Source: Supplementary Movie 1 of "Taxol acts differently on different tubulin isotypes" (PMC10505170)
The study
The authors make microtubules in vitro from purified recombinant tubulin of a single defined isotype (human α1β3, zebrafish or human α1β4; expressed in insect cells) and compare their assembly, stability and kinesin-driven gliding with and without the drug taxol. There are no cells in this assay.

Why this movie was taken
It shows human (Hs) α1β3 tubulin, 12 µM, with 500 nM taxol and GTP. Short porcine brain GMPCPP-microtubule seeds are anchored to a passivated glass surface in a flow cell, and free tubulin can add to their ends. Imaging is dark field at 30 °C; the isotype tubulin is unlabelled, so microtubules appear as pale lines by scattered light and there is no fluorescent marker. Single panel; the printed clock runs from 00:00 to 29:55 min:s over 300 frames, so about 6 s per frame. Scale bar 10 µm. Bright and dark spots in the field are not identified by the paper.

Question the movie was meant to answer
How do the length and shape of α1β3 microtubules behave over time in this taxol concentration?

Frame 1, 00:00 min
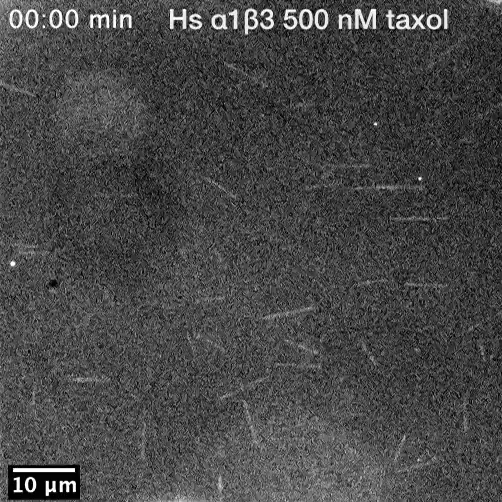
This is a minimal microtubule system: αβ-tubulin dimers, GTP, a drug, and anchored seeds that act as templates. The seeds hold GMPCPP, a GTP analogue that hydrolyses very slowly, so they resist disassembly and spare free α1β3 dimers the slow step of nucleation. GTP-dimers add to both seed ends, faster at the plus end, and hydrolyse their GTP once inside the lattice. Normally a cap of unhydrolysed GTP-tubulin holds an end together, and losing it triggers catastrophe, rapid shrinkage back to the seed. Taxol binds β-tubulin on the luminal side of the wall and strengthens contacts in the lattice, which generally suppresses that shrinkage. At 500 nM there is roughly one taxol per 24 dimers of the 12 µM tubulin. But taxol binds unassembled dimers at least 10,000 times more weakly than microtubules (PMC10049219), and most tubulin here is unassembled, so the little polymer present could be well occupied. The movie asks whether this dose alters how α1β3 polymers grow, shrink and hold their shape.

At time zero about two dozen separate microtubules are scattered in many orientations, mostly about 4 to 11 µm long and straight or nearly so, as expected for a stiff tube. They are probably seeds with little α1β3 extension yet, but unlabelled seed and new polymer both scatter light, so the boundary is not resolved. One frame cannot show which ends are growing.

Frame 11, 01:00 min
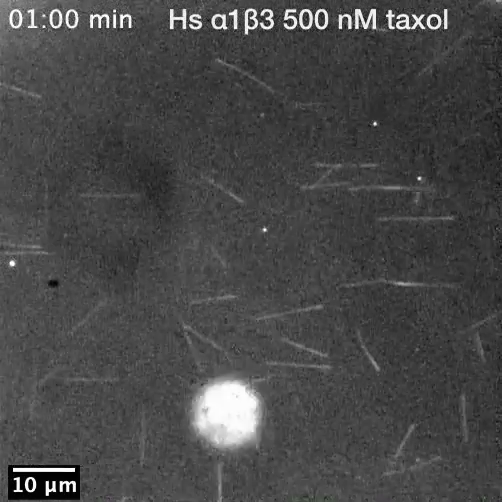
The anchored microtubules are in net elongation: GTP-bound α1β3 dimers are adding to both ends faster than they leave. Of two nearly parallel microtubules well clear of the others, one lengthens from about 9 to 12 µm and the other from about 7 to 10 µm. Each end gains roughly 1 to 2 µm in the minute, or some 1,600 dimers per micrometre for a 13-protofilament tube. The noisy first frame may hide faint tips, so these rates are upper estimates. Where one microtubule gains about twice as much at one end, that is probably its plus end.

Two neighbours have grown until their tips meet or overlap, brightening where their scattered light adds. I see no clear catastrophe, which fits stable GTP caps, taxol stabilisation or both; a minute cannot separate these. The new lengths remain nearly straight. The two microtubules lost behind the drifting bright body were intact shortly before, so they are masked rather than shown to depolymerise.

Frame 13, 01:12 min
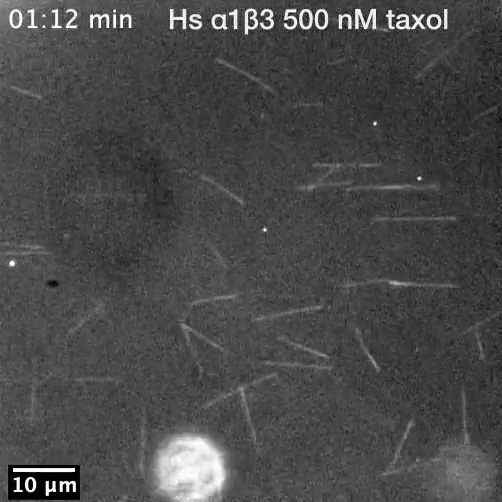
The two α1β3 microtubules that were masked a minute into growth have kept their polymer. As the bright body drifts off them they reappear in place as a T, one about 12 to 13 µm long and the other about 9 µm, which rules out complete depolymerisation behind it. The T is probably a chance contact between separately seeded polymers, because nothing in this mix is known to nucleate branches. The body and a second, fainter one now cover other microtubules, so those ends cannot be judged.

Elsewhere the lattice is largely holding. Growth at the earlier rate would add only about 0.2 to 0.4 µm per end in 12 s, close to the uncertainty in locating these pale tips, though one isolated microtubule does seem slightly longer. One microtubule at the field's edge now ends 1 to 2 µm short of its former extent. That could be the start of a catastrophe, but in a single frame with varying contrast it could equally be a faded tip.

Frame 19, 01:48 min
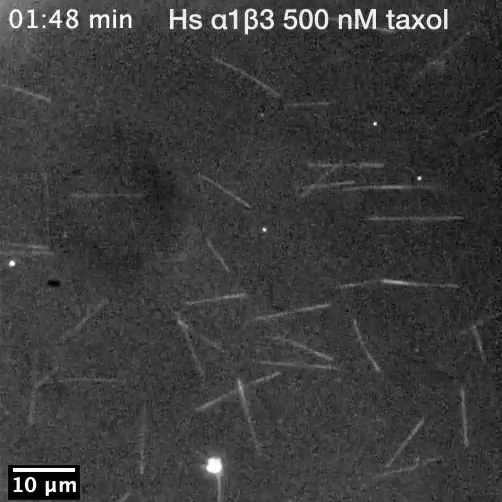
The α1β3 microtubules are still elongating, with no sign of slowing. One isolated polymer grows from about 13.5 to 15.5 µm in 36 s, each end gaining roughly 1 µm, a net 45 to 50 dimers per second. That is close to the first-minute rate, so the early estimates were not mainly faint tips, and free GTP-tubulin is probably not yet limiting. Another polymer extends mostly at one end, as expected if that is the plus end.

The stem of the T now pokes past its crossbar, supporting chance contact between separate microtubules over branching. The pair that met end to end now overlaps further, its brighter shared stretch lengthening as growth continues past the contact.

No microtubule shows steady retreat, so the suspected edge catastrophe gains no support; dimmer ones there have probably lost contrast. Stable caps and taxol remain inseparable explanations. New lengths stay nearly straight, with no evident taxol-induced curvature.

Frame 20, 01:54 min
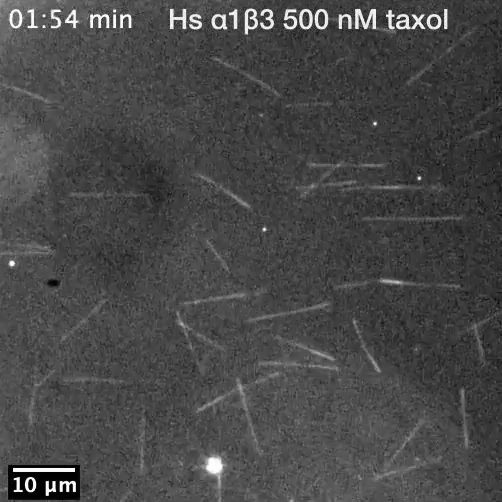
The α1β3 microtubules keep their polymer over these 6 s, and no catastrophe is evident. At the earlier rate each end should gain only about 0.1 to 0.2 µm, near the limit of what can be located here. The isolated polymer measured before appears about half a micrometre longer, consistent with continued addition but not enough to revise the rate. One microtubule seems to gain about 3 µm at one end, far too fast for dimer addition at that rate. A faint existing tip has more likely come into view, or a separate polymer lies in line with it.

A long polymer that was partly obscured now shows as a continuous, straight microtubule, so its lattice had not been lost. At the opposite edge, two side-by-side microtubules now seem to converge at their tips, perhaps because unanchored ends swing thermally, though one frame cannot establish contact or bundling. The faint upright microtubule lost near the drifting haze is not evidence of depolymerisation.

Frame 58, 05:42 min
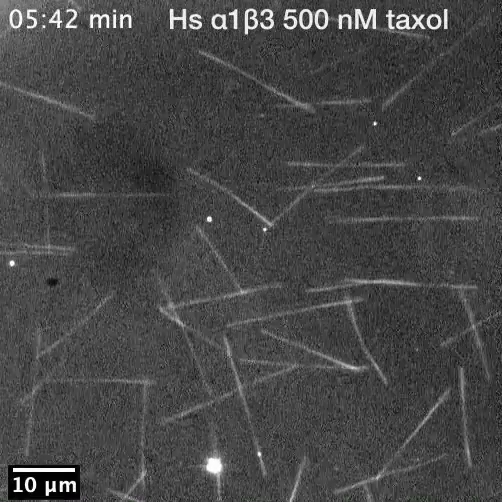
The α1β3 microtubules have stayed in sustained elongation, with no clear catastrophe among those I can follow, but growth has begun to slow. The isolated polymer measured before grows from about 16 to 24 µm, about 6 µm at one end and 2.5 at the other, and another gains about 6 and 2.5 µm. This repeated asymmetry fits plus and minus ends. Followed ends gain a median of about 0.8 µm/min, against 1.1 over the first two minutes. Free dimers are probably not scarce, because these few polymers hold little of the tubulin, so the cause is unclear.

Almost four minutes without a retreat suggests that taxol helps hold the lattice. Undrugged human α1A/βIII microtubules do undergo catastrophe in dark-field assays (PMC4933209), but an undrugged control in this mix is needed to separate taxol from stable caps.

Longer polymers now meet neighbours. Two tips form a V, and the overlapping pair's bright shared stretch grows from about 4 to 11 µm, probably by growth alongside each other. Most stay straight, but one elongates with a persistent gentle bow, perhaps from surface constraint or a lattice irregularity.

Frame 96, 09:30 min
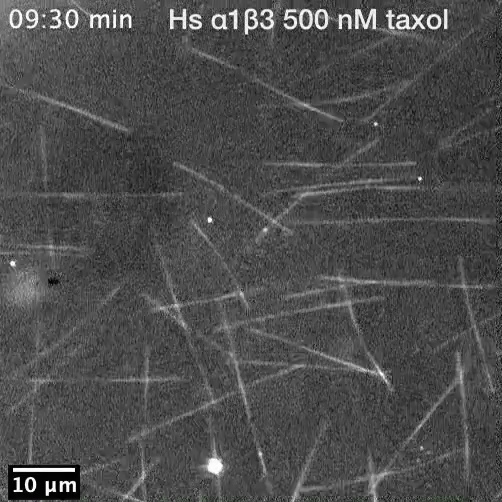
The α1β3 microtubules are still elongating at both ends, probably a little more slowly. The isolated polymer grows from about 24 to 32 µm, roughly 5 µm at its faster end and 2.5 at the other. That is about 2 µm/min, with the same end polarity as before, and its faster tip has almost reached a crossing pair of polymers. Others gain nearer 1 to 1.5 µm/min, and the median per end is about 0.65 µm/min. I see no clear catastrophe, though some faint tips cannot be judged.

Growth now carries ends past or against neighbours. The V has become a crossing, because both tips grew on, so their meeting was contact without arrest. One previously straight polymer acquires a curved extension that reaches a neighbouring microtubule; its unanchored tip was probably deflected, though lattice curvature is possible. The older bowed polymer lengthens and stays bowed.

A diagonal microtubule that was continuous shortly before now lacks a visible middle, and its lower part appears to bend into a neighbour. It may have broken or been deflected, but one frame cannot exclude lost contrast.

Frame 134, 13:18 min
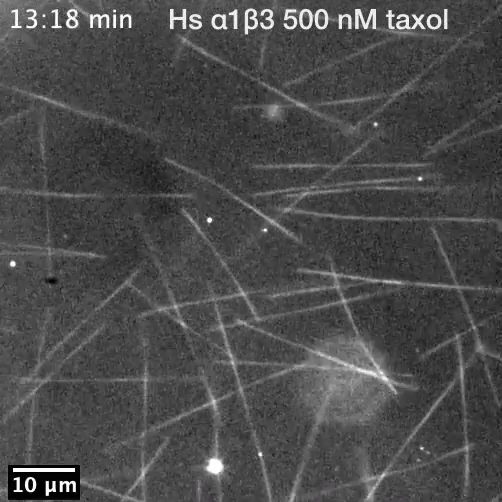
The α1β3 microtubules are still adding dimers at both ends, but more slowly. Several well-resolved polymers gain only about 3.5 to 5 µm in 3.8 minutes (one grows from about 24 to 28.5 µm), or roughly 0.9 to 1.3 µm/min. Per end the median is now about 0.5 µm/min, continuing the decline. Free tubulin may be falling, through polymer formed elsewhere in the chamber or loss of active protein. I see no clear catastrophe, so the lattice is still holding.

The isolated horizontal polymer's faster tip, which had been gaining about 1.4 µm/min, stops advancing clearly near 10 minutes as it meets a crossing pair of polymers. Contact may arrest it or steer it out of focus; a tip hidden along the crossing lines is also possible.

Most bends look elastic. A microtubule that was bowed where tips met lengthens and straightens, and its neighbours' ends now extend past the contact as separate tips. That favours transient deflection over fixed lattice curvature there. The diagonal suspected of breaking shows a continuous, straight middle again, and the neighbour it seemed to join also runs straight, so deflection or lost contrast fits better than breakage. Its faint lower tip remains uncertain.

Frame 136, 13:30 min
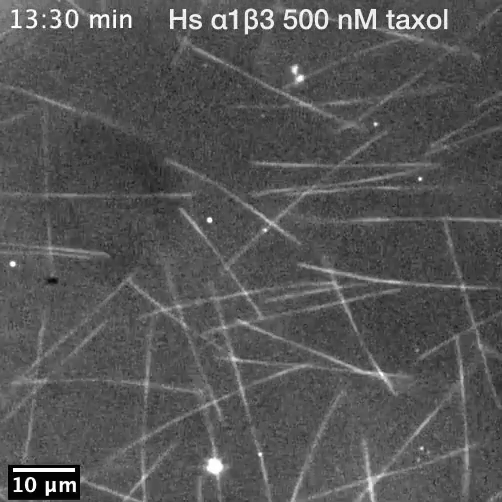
The α1β3 microtubules mainly show thermal bending over these 12 s, because growth at the recent rate would add only about 0.2 to 0.3 µm each. A horizontal polymer that was straight now bows, and one end of another swings by about 2 µm. Anchored only along part of their length, long polymers have extensions free to fluctuate, and a free stretch of 15 to 25 µm should move by about a micrometre even at millimetre-scale persistence length. These fast bends need no permanent curvature in the lattice.

The free ends probably also move in depth. One oblique polymer appears about 13 µm longer at its lower end, far too fast for dimer addition, so an existing faint stretch has come into view.

Conversely, one diagonal polymer's upper tip becomes progressively shorter by about 5 µm. That speed is plausible for a catastrophe, but fading as the end leaves focus would look the same. I see no other clear retreat.

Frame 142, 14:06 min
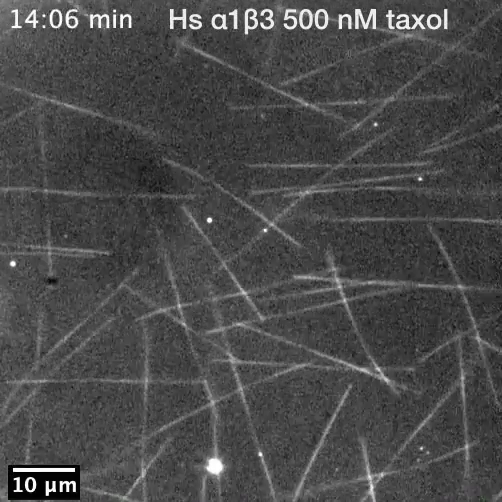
The α1β3 microtubules are mostly flexing thermally while keeping their polymer. Growth at the recent rate would add only about half a micrometre in 36 s, too little to separate from tip movement. The horizontal polymer that had bowed is straight again, and a steep one with a free upper end blurs, bows and straightens within seconds. Reversal this fast points to elastic bending of loosely held stretches, driven by collisions with water, rather than lattice curvature set by isotype or taxol. The older bowed polymer is different: it keeps a bend about 0.4 µm deep over 12 µm throughout. Another long microtubule's free end blurs, then sharpens about 2 µm to one side, as expected for a tip moving sideways and in depth.

The suspected diagonal catastrophe gains no support: unchecked shrinkage at that speed would have removed some 15 µm more, and no diagonal shows such a loss. One upper diagonal instead appears about 10 µm longer, far too fast for dimer addition, so an existing stretch has probably returned to focus. Single-frame lengths of these long polymers are therefore unreliable, and taxol's share in their persistence remains untested without a drug-free comparison.

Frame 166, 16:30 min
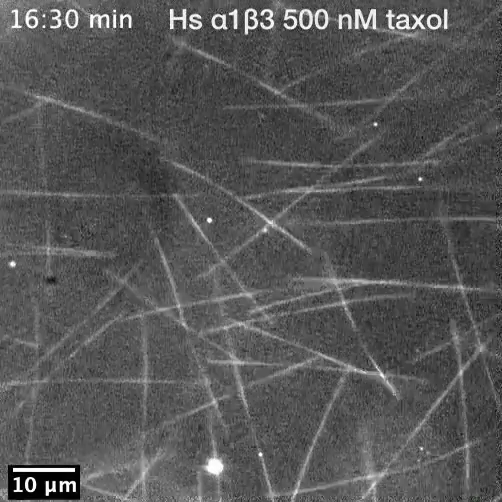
The α1β3 microtubules are still adding dimers while their loosely held ends wander in and out of focus. Several well-resolved tips advance about 0.5 to 1.4 µm in 2.4 minutes, or roughly 0.4 µm/min per end, so growth continues close to the slower pace reached at 13:18. A few ends appear 4 to 6 µm further out, which probably includes stretches returning to focus.

One steep polymer blurs almost out of sight, then returns sharp and about 2 µm longer, its tip now reaching a neighbour. Regrowth after catastrophe would have to replace a long stretch within about a minute, so movement in depth fits far better.

Growth is also closing gaps. Two tips once about 3.5 µm apart now meet as a bent, apparently continuous line. Contact or overlap is likelier than annealing, because the angle at their junction remains. I see no clear catastrophe. The older bowed polymer still bends by about 0.4 µm over 12 µm, against 0.6 to 0.7 µm early on, so its curvature has partly relaxed but outlasts thermal fluctuation.

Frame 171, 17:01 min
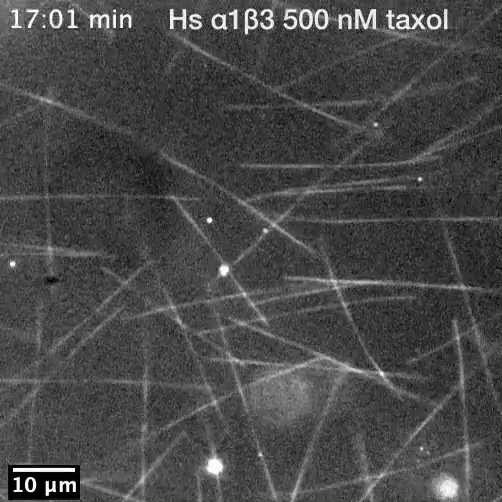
The α1β3 microtubules are again mainly fluctuating. Growth at the recent rate would add only about 0.2 µm per end in 31 s, so most apparent length changes are not assembly. One upper diagonal looks some 7 µm longer at its lower end, which is probably existing polymer swinging back into focus. A faint stretch now seems to continue from the bowed steep polymer's lower tip, but it lines up with a shallower neighbour that crosses there, so it is more likely that neighbour's free end than a bent tip.

The two tips that had met as a bent line now lie apart by about 2 µm as separate ends. That supports the earlier reading of contact or overlap and argues against annealing into one lattice.

One oblique polymer's upper tip ends about 6 to 7 µm short of where it reached a neighbour. Catastrophe could remove that much in this time, but so could tilting out of focus; continued retreat would be needed to tell. I see no other clear loss, so most of the lattice is still holding.

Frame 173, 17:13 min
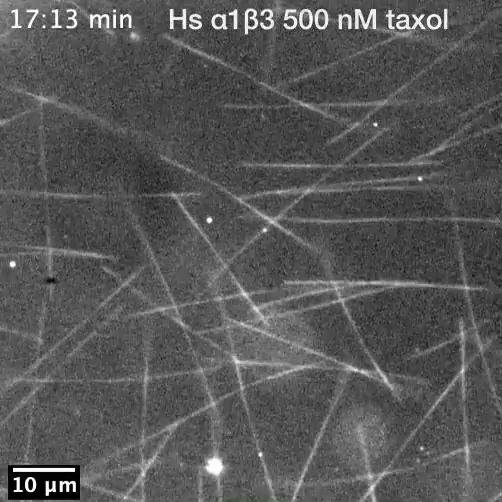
The α1β3 microtubules are still bending and relaxing rather than measurably assembling: growth at the recent rate would add only about 0.1 µm per end in 12 s. The faint stretch of some 5 to 7 µm that seemed to continue the steep polymer's lower tip separates from it within about 6 s as the crossing neighbour's end, then fades. The steep polymer itself keeps its tip and its gentle bow, so it neither bent sharply nor shrank.

A long horizontal microtubule changes from straight to bowed, while another's bowed end straightens and swings about 2 µm toward a neighbour. No sliding motor is listed for this assay, so thermal motion, perhaps with local flow, is the probable cause.

One left-hand diagonal shows about 10 µm more at its upper end, too fast for dimer addition and probably a stretch returning to focus. I see no convincing catastrophe; most polymer persists, though 12 s says little about taxol's contribution.

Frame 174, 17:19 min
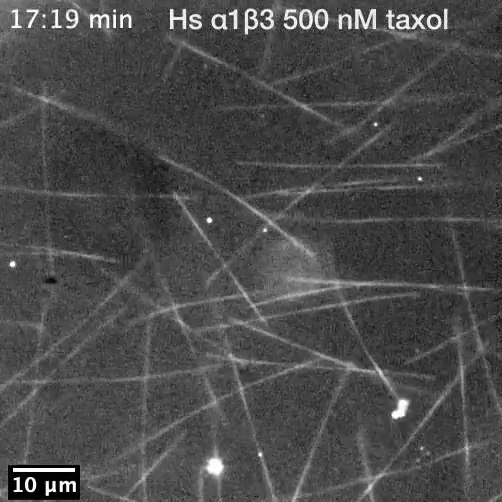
The α1β3 microtubules are still fluctuating rather than measurably assembling, since 6 s of growth at the recent rate adds less than 0.1 µm per end. One shallow oblique polymer, whose right end had merged with a thick horizontal microtubule, now lies clear of it by about a micrometre as a distinct tip. Their contact was therefore not stable bundling along that stretch, as expected for a loosely held end moving thermally.

An upper-right diagonal loses about 7 to 8 µm from its upper end, while a short stretch of about 6 µm appears beside another polymer's upper tip. Both are too fast for tubulin exchange at typical rates, so existing polymer is probably moving in depth.

The long diagonal's bent continuation is now interrupted beneath drifting haze, which hides it rather than showing breakage. A bright body, possibly an aggregate, appears at one steep polymer's lower tip, so that end cannot be judged. I see no convincing catastrophe.

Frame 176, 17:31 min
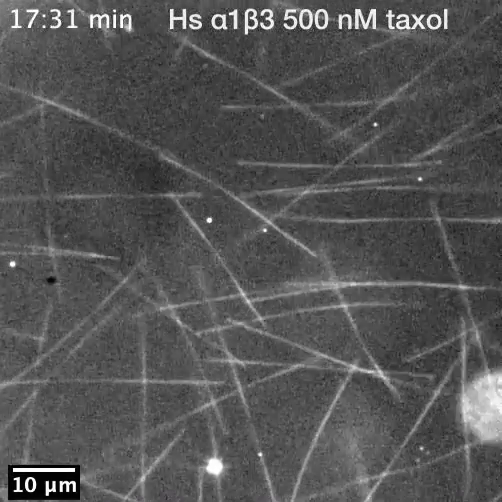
The α1β3 microtubules are again flexing and tilting through focus; 12 s of growth at the recent rate would add only about 0.1 µm per end. The upper-right diagonal that seemed to lose 7 to 8 µm has recovered about that length within 12 s, so depth movement is supported and catastrophe with regrowth is effectively excluded. Two steep polymers also appear about 6 and 10 µm longer at their upper ends, too fast for dimer addition.

The oblique tip that had cleared the thick horizontal microtubule merges with its line again as that polymer bows, so this contact comes and goes. One lower steep polymer stays straight for 6 s, then bows, while a curved horizontal one straightens, all consistent with elastic bending.

With the bright body gone, the steep polymer's lower tip is intact, so the body had not marked a lost end. The long diagonal's continuation is visible again, while a new bright body hides other ends. I see no convincing catastrophe.

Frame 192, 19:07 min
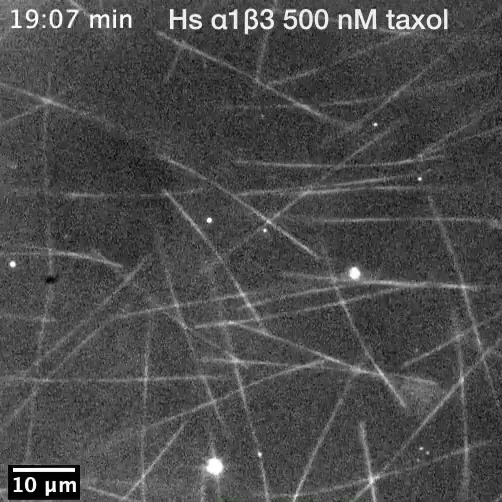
The α1β3 microtubules are still adding dimers slowly while their loosely held ends swing. The clearest tips, the lower end of the curved steep polymer and the upper end of a central diagonal, each advance about 1 µm in 96 s. That is roughly 0.5 to 0.6 µm/min, and the median of several tips is just under 0.5, so growth has not slowed since 16:30.

Larger changes are probably movement in depth. A steep polymer reaching up from the lower edge blurs, disappears and sharpens again, so it is not newly nucleated. A nearby diagonal gains about 9 µm abruptly, too fast for assembly.

The thick horizontal line now opens into crossing polymers with separate left ends, while another oblique polymer swings from a bowed, separate path into contact with it. Overlap therefore explains its brightness better than stable bundling. Its right end looks at least 4 µm shorter but then holds still for about 18 s, which argues against ongoing catastrophe. I see no convincing depolymerisation elsewhere.

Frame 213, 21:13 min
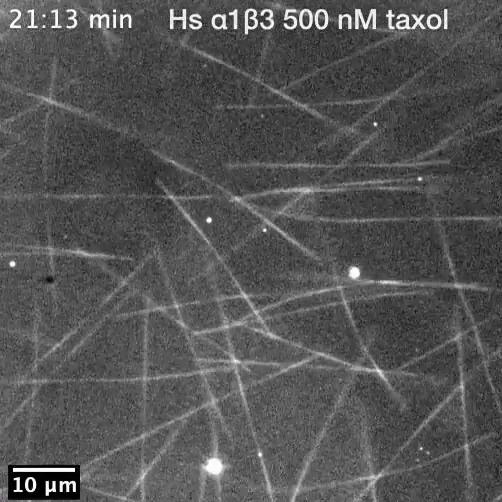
The α1β3 microtubules are still adding dimers slowly. The central diagonal's upper tip advances about 2 µm in 2.1 minutes, while a straight horizontal polymer gains only about 0.5 to 1.2 µm at each end. At roughly 0.2 to 1 µm/min per end, with a median near 0.4, growth shows no clear further slowing.

Thermal motion dominates the other changes. An oblique polymer arches into the line of the thick horizontal microtubule, so their contact remains changeable. The left-hand curved microtubule has straightened, favouring elastic bending there. The curved steep polymer instead keeps its bow, about 0.4 µm deep over 12 µm, with only small fluctuations; a surface hold or a lasting lattice bend could maintain it.

Two ends look shorter. A lower-right diagonal appears to lose about 8 µm back to a crossing, but its end then stays there for over a minute and a faint stretch still lies beyond it, so tilting out of focus is likelier than catastrophe. The curved steep polymer's upper 7 µm fades within the last 24 s; shrinkage could be that fast, so it remains unresolved. Elsewhere the lattice persists.

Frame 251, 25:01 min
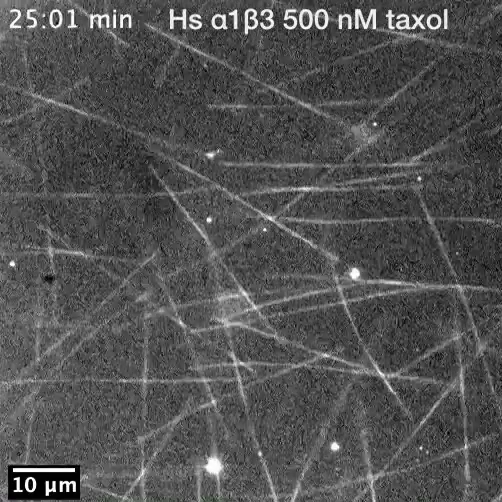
The α1β3 microtubules are still elongating slowly, while thermal tilting and bending produce the larger apparent length changes. The central diagonal's upper tip advances about 2.5 µm in 3.8 minutes and the curved steep polymer's lower tip nearly 2 µm, or 0.4 to 0.7 µm/min. Several other tips gain 0.2 to 0.4 µm/min, so the pace held since about 13:18 continues with no clear further slowing.

A lower diagonal that ended at a crossing shows about 9 µm beyond it at 23:43, then loses it within 42 s. Appearance on this scale is too fast for dimer addition, so depth movement fits best. A faint stretch reappears above the curved steep polymer by 21:49, weakening the suspected catastrophe, although a neighbouring tip lies along the same path.

The long lower oblique polymer now lacks about 10 µm at its lower left. Shrinkage, tilting and poorer contrast all remain possible. Elsewhere the lattice persists, and contacts along the thick horizontal line keep opening and closing.

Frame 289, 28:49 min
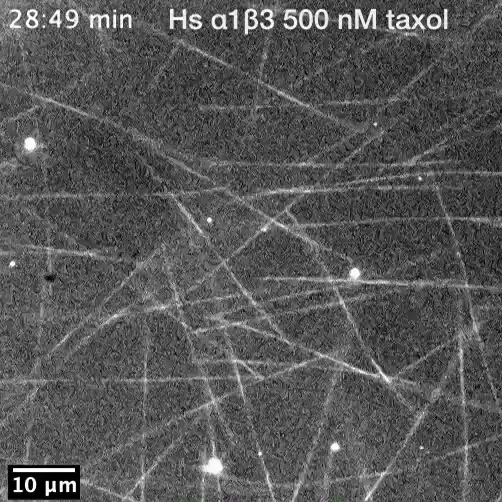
The α1β3 microtubules are still growing slowly. The left tips of two upper horizontal polymers each advance about 1 to 1.7 µm in 3.8 minutes, and the lower-right tip of the long diagonal about 2.5 µm. At roughly 0.3 to 0.7 µm/min, against about 1.1 per end in the first two minutes, growth is clearly slower than at the start, but it has held near 0.4 µm/min per end since about 13:18. A fall in active free tubulin or GTP could explain the early decline; steady growth since then argues against their running out.

Both suspected catastrophes weaken. The curved steep polymer's upper stretch reappears as a separate line crossing the long diagonal, and the oblique polymer regains its missing 10 µm at the lower left, so depth movement fits both. I see no convincing depolymerisation.

Loosely held stretches keep flexing: one horizontal polymer's left end swings about 3.5 µm and returns, while a left-hand polymer that was straight bows within the last 36 s. The mostly straight, reversible shapes argue against widespread fixed curvature. Taxol's contribution to this persistence still needs a drug-free comparison.

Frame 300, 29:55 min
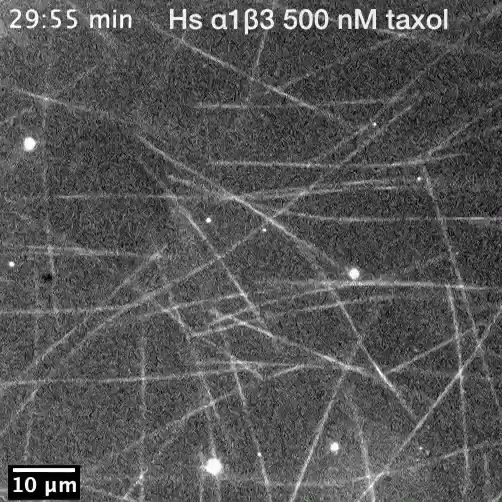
The α1β3 microtubules are still flexing and tilting through focus; at the recent rate, 66 s adds only about 0.3 to 0.8 µm per end, within tip error. The lower-right diagonal regains roughly 10 µm beyond a steep neighbour in the last 12 s, far too fast for dimer addition; that stretch was last seen at about 27:20, so it is existing polymer back in view. At 29:43 two long left-hand horizontal polymers each lose about 9 µm from view. Both stretches are visible again at 29:49, and one fades once more at 29:55. Shrinkage cannot reverse within 6 s, so these ends are moving through focus.

The thick horizontal microtubule arches, while a bowed left-hand one straightens, again fitting elastic bending.

Over 30 minutes the polymers grew from about 4 to 11 µm to several tens of micrometres, slowing mostly in the first 13 minutes, with no convincing catastrophe and mostly straight, reversible shapes. Taxol probably contributes to that stability, but GTP caps alone cannot be excluded without a drug-free comparison.

